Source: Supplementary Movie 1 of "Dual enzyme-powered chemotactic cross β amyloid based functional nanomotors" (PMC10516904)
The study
The authors assemble a short amyloid peptide (Ac-KLVFFAL, from the core of Aβ 1–42) into nanotubes, shorten them by probe sonication to about 180–560 nm, and bind enzymes to their surface. They film the particles by time-lapse microscopy and test how enzymes and their substrates affect particle movement. There are no cells.

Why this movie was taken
It is the no-urea condition in a series with different urea concentrations (25, 50 and 100 mM in the following movies). The nanotubes carry urease, an enzyme that converts urea to ammonia and CO2, but no urea is added. Single panel, greyscale transmitted-light view (it looks like DIC, but the paper does not state the mode for this movie). The blue marks are probably a software-drawn track of one particle; no legend is given. The other spots and rings are not identified. 50 frames, no clock; frame interval not stated. Scale bar 5 µm.

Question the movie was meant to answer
How do urease-loaded short nanotubes move when no urea is present?

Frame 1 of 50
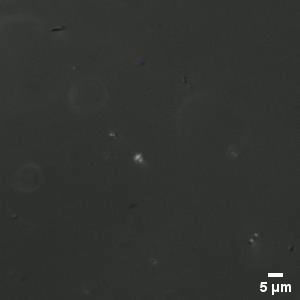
Urease sits here on short amyloid nanotubes with no urea to hydrolyse, so the enzyme should be idle and thermal collisions with water should be the main driver of particle movement. The tubes are built from Ac-KLVFFAL peptides, which stack through β-sheet hydrogen bonding and hydrophobic contacts; sonication cuts them to about 180–560 nm, small enough for Brownian motion to move and rotate them readily. With urea, urease would release ammonia and CO2, and the series asks whether that turnover changes tube movement. This condition supplies the baseline: passive particles should wander without a lasting heading, whereas a shared direction among neighbours would point to drift in the fluid.

At the start the suspension is dilute, with scattered particles mostly many micrometres apart, so most have room to move independently. The tracked particle carries only a small mark, consistent with a path just beginning. Single sonicated tubes would be near or below optical resolution, so the dark rod about 5 µm long and the bright clump a few micrometres across are too large to be one; they are probably aggregates, uncut tubes or debris. The faint rings are perhaps out-of-focus objects. One frame cannot yet show whether anything is moving.

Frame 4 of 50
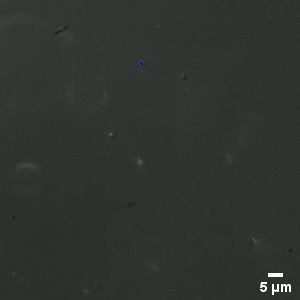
The particles are now jostling individually, as thermal motion predicts for urease tubes without substrate. The tracked particle shifts only a few tenths of a micrometre, whereas the bright clump moves about 1.5 µm and a faint particle beyond it about 2.5 µm. Their headings differ: the clump and the faint particle move sideways in opposite directions, and the small dark object near the tracked particle goes against the clump's main direction. A uniform current therefore cannot explain all the motion, although several particles share one component, so weak drift remains possible over so few frames.

The dark rod turns by roughly 20°, mostly in the first step, so it is free to rotate rather than firmly stuck. The clump dims and the paired spots lower down merge into one elongated signal, probably because they tumble or leave focus; neither shows disassembly or fusion. The rings hardly shift, but the small ring brightens along one side, so whatever makes it is probably changing tilt or depth. At this stage the arcs of the small ring and those of the ring above the clump lie on nearly perpendicular axes, so a single directional contrast effect would not explain both.

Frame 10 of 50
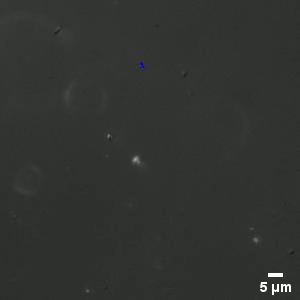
Without urea, the nanotube suspension keeps behaving like passive, thermally driven matter. The tracked particle ends about 1 µm from where it was, and its track thickens into a compact knot instead of a straight line, as expected when successive kicks from water are unrelated. It moves opposite to the small dark object nearest it, while the bright clump and the spot next to it also shift about 1 µm with opposing components. That weakens the case for shared drift.

The clump brightens, dims and brightens again, so its earlier dimming was reversible, probably from tumbling or moving through focus. The dark rod steepens, then looks about a third shorter; it is probably tilting out of the focal plane, though breakage cannot be excluded. A faint particle fades away, likely by diffusing in depth.

On the ring above the clump, the stronger bright arc switches from one side to the other, so the rings may be out-of-focus particles that also move or reorient.

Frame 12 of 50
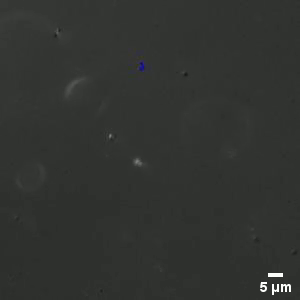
Without urea to turn over, the nanotube suspension still shows thermal jostling, and over these two steps tumbling and movement in depth stand out more than travel. The tracked particle stays within its compact knot, whose marks only fill in, as if it were revisiting the same small area. The bright clump shifts about 0.7 µm and the spot beside it about 0.5 µm, while the small dark object nearest the tracked particle barely moves, so no common drift appears.

The dark rod stays elongated through the first step, then shortens to a compact bright-and-dark pair, probably as it tilts toward end-on. The brighter of the paired spots dims and then turns dark, which fits a particle crossing the focal plane better than chemical change. On the ring above the clump, two opposing arcs swing round together by a few tens of degrees, and the upper one brightens; this supports a defocused, elongated object that is rotating, though its identity remains unknown.

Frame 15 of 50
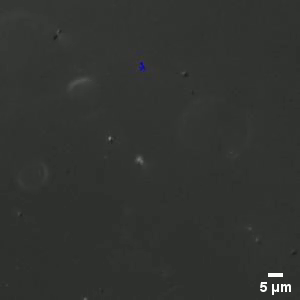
Without substrate, the nanotube suspension remains in local thermal wandering. The tracked particle's path stays a compact knot and gains only a short extension, roughly half a micrometre, on one side. The bright clump and the spot beside it each shift about 0.8 µm with opposing main components, while the dark object nearest the tracked particle hardly moves. The small ring and the particle below it move partly the clump's way, by about 1 and 1.7 µm, but the spot's opposite motion argues against one uniform current.

The dark rod lengthens again after its compact phase, which favours tilting over breakage, although it has not regained its original length. The member of the lower pair that had turned dark is bright again, fades, then returns, consistent with repeated excursions through focus. On the ring above the clump, both arcs turn the same way by about 20° or more, further supporting rotation. A small dark spot near the tracked particle's neighbour, visible in earlier frames but almost lost at the start of this interval, darkens again; it probably left focus and has now returned.

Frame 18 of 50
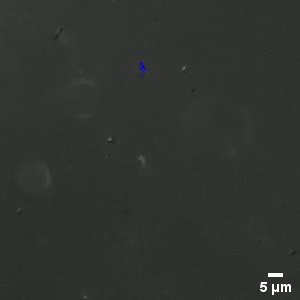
Thermal motion still accounts for what these substrate-free nanotubes do. The tracked particle's path stays a compact knot through two steps, then gains a short extension of roughly 1.5 µm in the last one. A single long step is expected occasionally in a random walk and does not make a heading. Its nearest neighbour moves the opposite way, about 2 µm overall and mostly in the first step, so one current cannot carry both. That neighbour also turns from dark to bright, probably by crossing the focal plane.

The dark rod is again one continuous line about 5 µm long, its original length, which makes the breakage I left open unlikely: it was tilting. The clump dims, brightens and dims again while shifting only about 0.7 µm. The lower pair fades almost completely, most simply by leaving focus. On the ring above the clump, both arcs turn together by about 20–25°, consistent with continuing rotation of a defocused object.

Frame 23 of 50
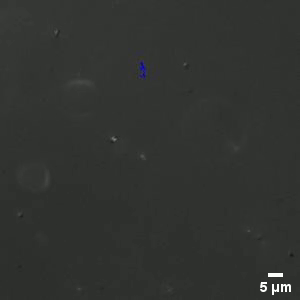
Without urea, the nanotubes keep wandering thermally, and the tracked particle now shows it clearly: the roughly 1.5 µm extension was not the start of a run. The path goes on for less than 1 µm more in the next step, then its marks fill in around that end, as expected when a large random step is followed by unrelated ones. The knot is now longer than wide, about 5 by 2 µm, but short random walks are often lopsided by chance, so this alone does not show propulsion.

The neighbour shifts about 1.3 µm toward the other end of the tracked knot's long axis. The spot beside the clump lingers, moves over 1 µm sideways in one step, then nearly stops, so shared flow remains a poor explanation.

The rod shortens again to a compact bright-and-dark signal, most simply by tilting toward end-on. The clump flares and dims, and the lower pair reappears, probably through focus changes. On the ring above the clump, the upper arc now stays almost in place, so its rotation has not continued steadily.

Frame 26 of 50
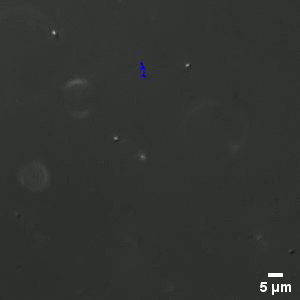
Still lacking urea, the nanotube suspension shows uncorrelated local wandering, with no sign of propulsion. The tracked particle's knot keeps its length of about 5 µm and only fills in, mostly at the end reached by the earlier long step. The particle is therefore lingering where that step left it instead of continuing outward, which further weakens any reading of the elongated knot as directed travel.

The clump makes a brief excursion of about half a micrometre and ends where it began, while the former rod moves roughly 0.8 µm away from the tracked particle's side. The tracked particle's neighbour steps out by about 1 µm and then partly returns, so a shared current would not explain these paths.

The rod turns from dark to bright, lengthens briefly and compacts again. Its visible axis has now swung past the direction of the knot's long axis, having leaned the other way at frame 18, so the rod is probably turning as well as tilting toward end-on. The two-lobed clump becomes a single compact spot, and the lower pair fades to a faint patch. The ring above the clump brightens in its lower arc, and the ring below it fills in, fitting defocused particles moving in depth.

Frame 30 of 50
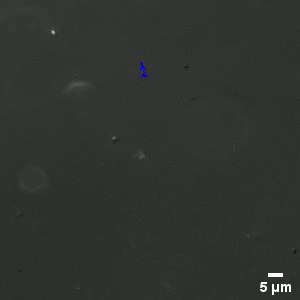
The urease tubes still lack fuel, and the suspension keeps wandering thermally. The ring above the clump turns a little and then turns back: its upper arc tilts by about 10° over two steps, with the lower arc tilting the same way, then swings back before the lower one fades almost out. So small a reversal is only modest support, but it fits rotational Brownian motion of a defocused object better than steady spinning, as its earlier stall hinted.

The tracked particle's knot only thickens sideways, by less than 1 µm, at the end nearest the clump, so it is still reworking the same ground. The rod, the neighbour and the clump all share a sideways component of under 1 µm, but the dark particle beyond the lower pair moves about 1 µm the other way, so uniform drift remains unlikely.

The rod dims, lengthens, then compacts and brightens strongly. The neighbour, bright through the preceding frames, flips to dark within a single step, while the lower pair nearly vanishes. These changes again fit tumbling and movement through focus.

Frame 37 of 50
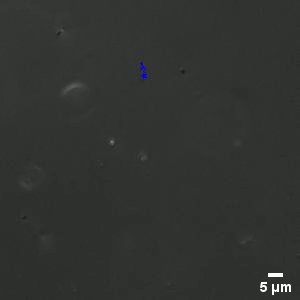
The urease tubes remain without substrate and still wander thermally, though this interval gives weak drift its best support so far. The neighbour, the clump, the spot beside it and the particle below the small ring all shift about 0.6–1.4 µm along the tracked knot's long axis, toward its clump end. The rod makes no such shift, however. It moves furthest of these particles, about 2.5 µm sideways, in the same sideways sense as the clump and the particle below the small ring, while the neighbour and spot go the other way. Mild flow may therefore add to Brownian motion, but it does not explain the individual paths.

The tracked particle's knot only fills in at that same end, gaining less than 0.5 µm, so no directed run has developed.

The rod also turns back: its visible axis, which had leaned to one side of the knot's long axis, passes that direction and leans to its original side again, as its bright signal becomes a dark-and-bright pair. Such a reversal is what rotational Brownian motion predicts, and here it is seen in the rod itself. The ring above the clump likewise tilts, flattens and tilts again by roughly 15°. The lower pair flares, fades and returns elongated, probably through tumbling and movement through focus.

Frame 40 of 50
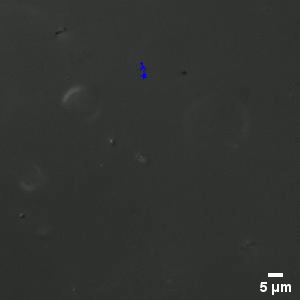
The urea-free suspension keeps wandering thermally, and the weak drift favoured last time does not persist as a shared current. The tracked particle's neighbour, the clump and the elongated lower pair shift up to about 1 µm with a component toward the knot's clump end, but the spot beside the clump and the particle below the small ring move the other way along that axis, by about 0.3 and 0.8 µm. A faint patch below that particle also goes the opposite way, by 3–4 µm, mostly in one step; a change in a blurred object's tilt or depth could mimic part of that. Non-uniform flow remains possible.

The knot gains no visible extension or new marks, which fits revisiting, though overlapping marks cannot show where the tracked particle is now.

The rod lengthens to 3–4 µm and lies close to the direction it had at the start. Having turned well away and come back, it looks like a freely tumbling object with no preferred sense of rotation. Both arcs of the ring above the clump turn together by roughly 20°, an episode of rotation rather than evidence of steady spinning. A faint ring about 20 µm wide becomes clearer, probably from a strongly defocused particle.

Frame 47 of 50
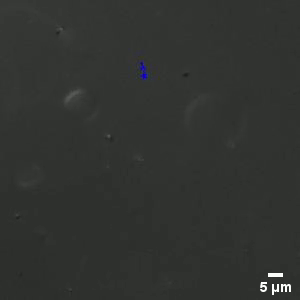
Without urea, the nanotube suspension keeps its passive wandering, and neighbouring particles again take opposing paths. The tracked particle's neighbour first moves slightly toward the knot's far end, then turns back and finishes about 0.9 µm away, toward the clump end. The spot beside the clump goes the other way along that axis, by about 1.5 µm, roughly half of it in the last step, while the clump, now very dim, hardly moves along it. Sideways, the clump, the spot and the particle below the small ring share a shift of roughly 1 µm, but the neighbour moves oppositely, so any flow must be weak or local. The knot does not grow, so no propelled run appears.

The rod shortens to a bright-and-dark pair, while the lower pair brightens, then vanishes, again probably through tilting and defocus. The wide faint ring's opposing arcs sharpen, and those of the ring above the clump lie along nearly the same axis. A shared directional contrast could contribute to that match. It is unlikely to be the whole cause, because the wide ring's arcs have kept about this axis all along, while those of the other ring turned by tens of degrees before coming into line.

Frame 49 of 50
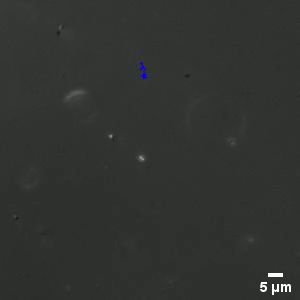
With no urea to hydrolyse, the nanotube suspension ends as it began, wandering thermally. The tracked particle's knot stays about 5 µm long and gains no visible extension, so nothing resembles a sustained run, although overlapping marks still hide its current position. The neighbour, the clump and the spot beside it all shift roughly 0.5–1 µm sideways in one direction, while the particle below the small ring goes about 0.7 µm the other way. Weak local flow could add to Brownian motion, but uniform drift does not fit.

The clump and its companion spot brighten, one sharpening into a short streak, probably as they come into focus or reorient. The rod steepens and then lengthens to nearly 4 µm, again favouring tilting.

On the ring above the clump, the upper arc turns by about 15°, all in the first step, while the wide ring's arcs become fainter and more even. Fixed directional contrast alone would not produce such different changes, so object rotation or tilt probably contributes.

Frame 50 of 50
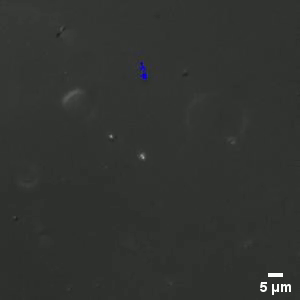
The urea-free nanotube suspension finishes with unrelated thermal steps and no propelled run. In this last step the tracked particle's neighbour shifts about 0.8 µm and turns partly bright, the clump moves about 0.6 µm toward the tracked knot, the rod shifts a similar distance roughly the opposite way, and the spot beside the clump barely moves. The rod also turns by roughly 15° and lengthens slightly, again consistent with free tumbling. On the ring above the clump, the upper arc tilts by roughly 10–15° more and the lower one nearly fades, probably through reorientation or defocus.

The tracked particle's knot stays about 5 µm long. A few last marks thicken its clump end and a faint shadow shows just beyond them, so the particle probably finishes there, where its marks have gathered since the long step. Such a compact path does not show a barrier or trap, since a short random walk can look the same. This gives the series a plausible passive baseline. With one marked track and no frame interval, the movie cannot yield a diffusion coefficient in physical units or prove that urease is idle. Comparison with the urea movies is needed to show whether turnover changes movement.

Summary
Ac-KLVFFAL peptides stack through β-sheet hydrogen bonds and hydrophobic contacts into nanotubes whose surfaces carry urease. Without urea, the enzyme should make no ammonia or CO2, leaving mainly water collisions and any fluid flow to move the tubes. Times are frame numbers, since the interval is unknown. The tracked particle starts at a small mark (frame 1), works through a compact knot (frame 12), then takes one longer step of about 1.5 µm (frames 15–18). It does not continue as a run: the path is about 5 µm long by frame 23, and later marks mostly fill in its clump end (frames 26–50). Its neighbour wanders nearly 5 µm the opposite way by frame 26, then comes about halfway back by frame 40. The clump and its companion spot finish within about 1.5 µm of their starts. The rod looks long, then compact, and its visible axis turns well past the knot's long axis by frame 26 and is back near its first direction by frame 40, as expected if it tumbles in three dimensions.

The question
Without urea, the visible particles wander and tumble without a lasting shared heading, consistent with Brownian motion. Six unmarked particles each have a mean squared displacement of about 0.2–0.3 µm² per frame. For most of them it grows roughly in proportion to elapsed frames over short spans, and steps of different particles are at most weakly correlated. Uniform drift therefore fits poorly, although frames 30–37 leave room for weak or local flow. The movie answers the question only partly: one marked track, overlapping marks and no frame interval prevent a diffusion coefficient in physical units or a test for weak propulsion, and urease cannot be confirmed idle. In the companion 25 mM urea movie, the marked track spreads over nearly 20 µm, and four unmarked particles have about 2–2.6 µm² per frame. A longer frame interval could produce the same difference, so the intervals are needed before urease gets the credit. Other work advises more than 20 tracks to establish even a 10% change in diffusion of small Brownian motors (PMC6744498).

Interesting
First, a rod about 5 µm long far exceeds the sonicated range. It could be an uncut tube, a bundle or debris; its recovered length at frame 18 makes tilting, rather than breakage, fairly likely. Labelled peptide with correlated electron microscopy would identify it.

Second, the rod offers a check that needs no clock. Over 14 steps in which its axis could be followed, it turns by about 9° per frame (root mean square) while its centre has a mean squared displacement of about 0.2 µm². That ratio is of the order expected for a passive slender rod of this length, though angle errors and tilt make this only a rough test. The rod and neighbour also switch between dark and bright. This may report orientation as well as depth, since birefringent gold nanorods do so in DIC (PMC5638882); whether it holds for these tubes is a guess. The arcs on the ring above the clump also turn and turn back (frames 12, 26, 40, 50), and in frames 1–4 different rings point along different axes, so rotation of defocused elongated objects is moderately likely. Focal series of rods at known angles would test both.

Third, the tracked marks become dense in two regions: one filled before the long step, the other after it. Brief surface contact could hold the particle in each, but confidence is low, because the freely moving clump also stays within about 1.3 by 1.9 µm over one stretch of 31 frames. Many timed tracks, at different heights above passivated and bare glass and with enzyme-free tubes, would separate these explanations.

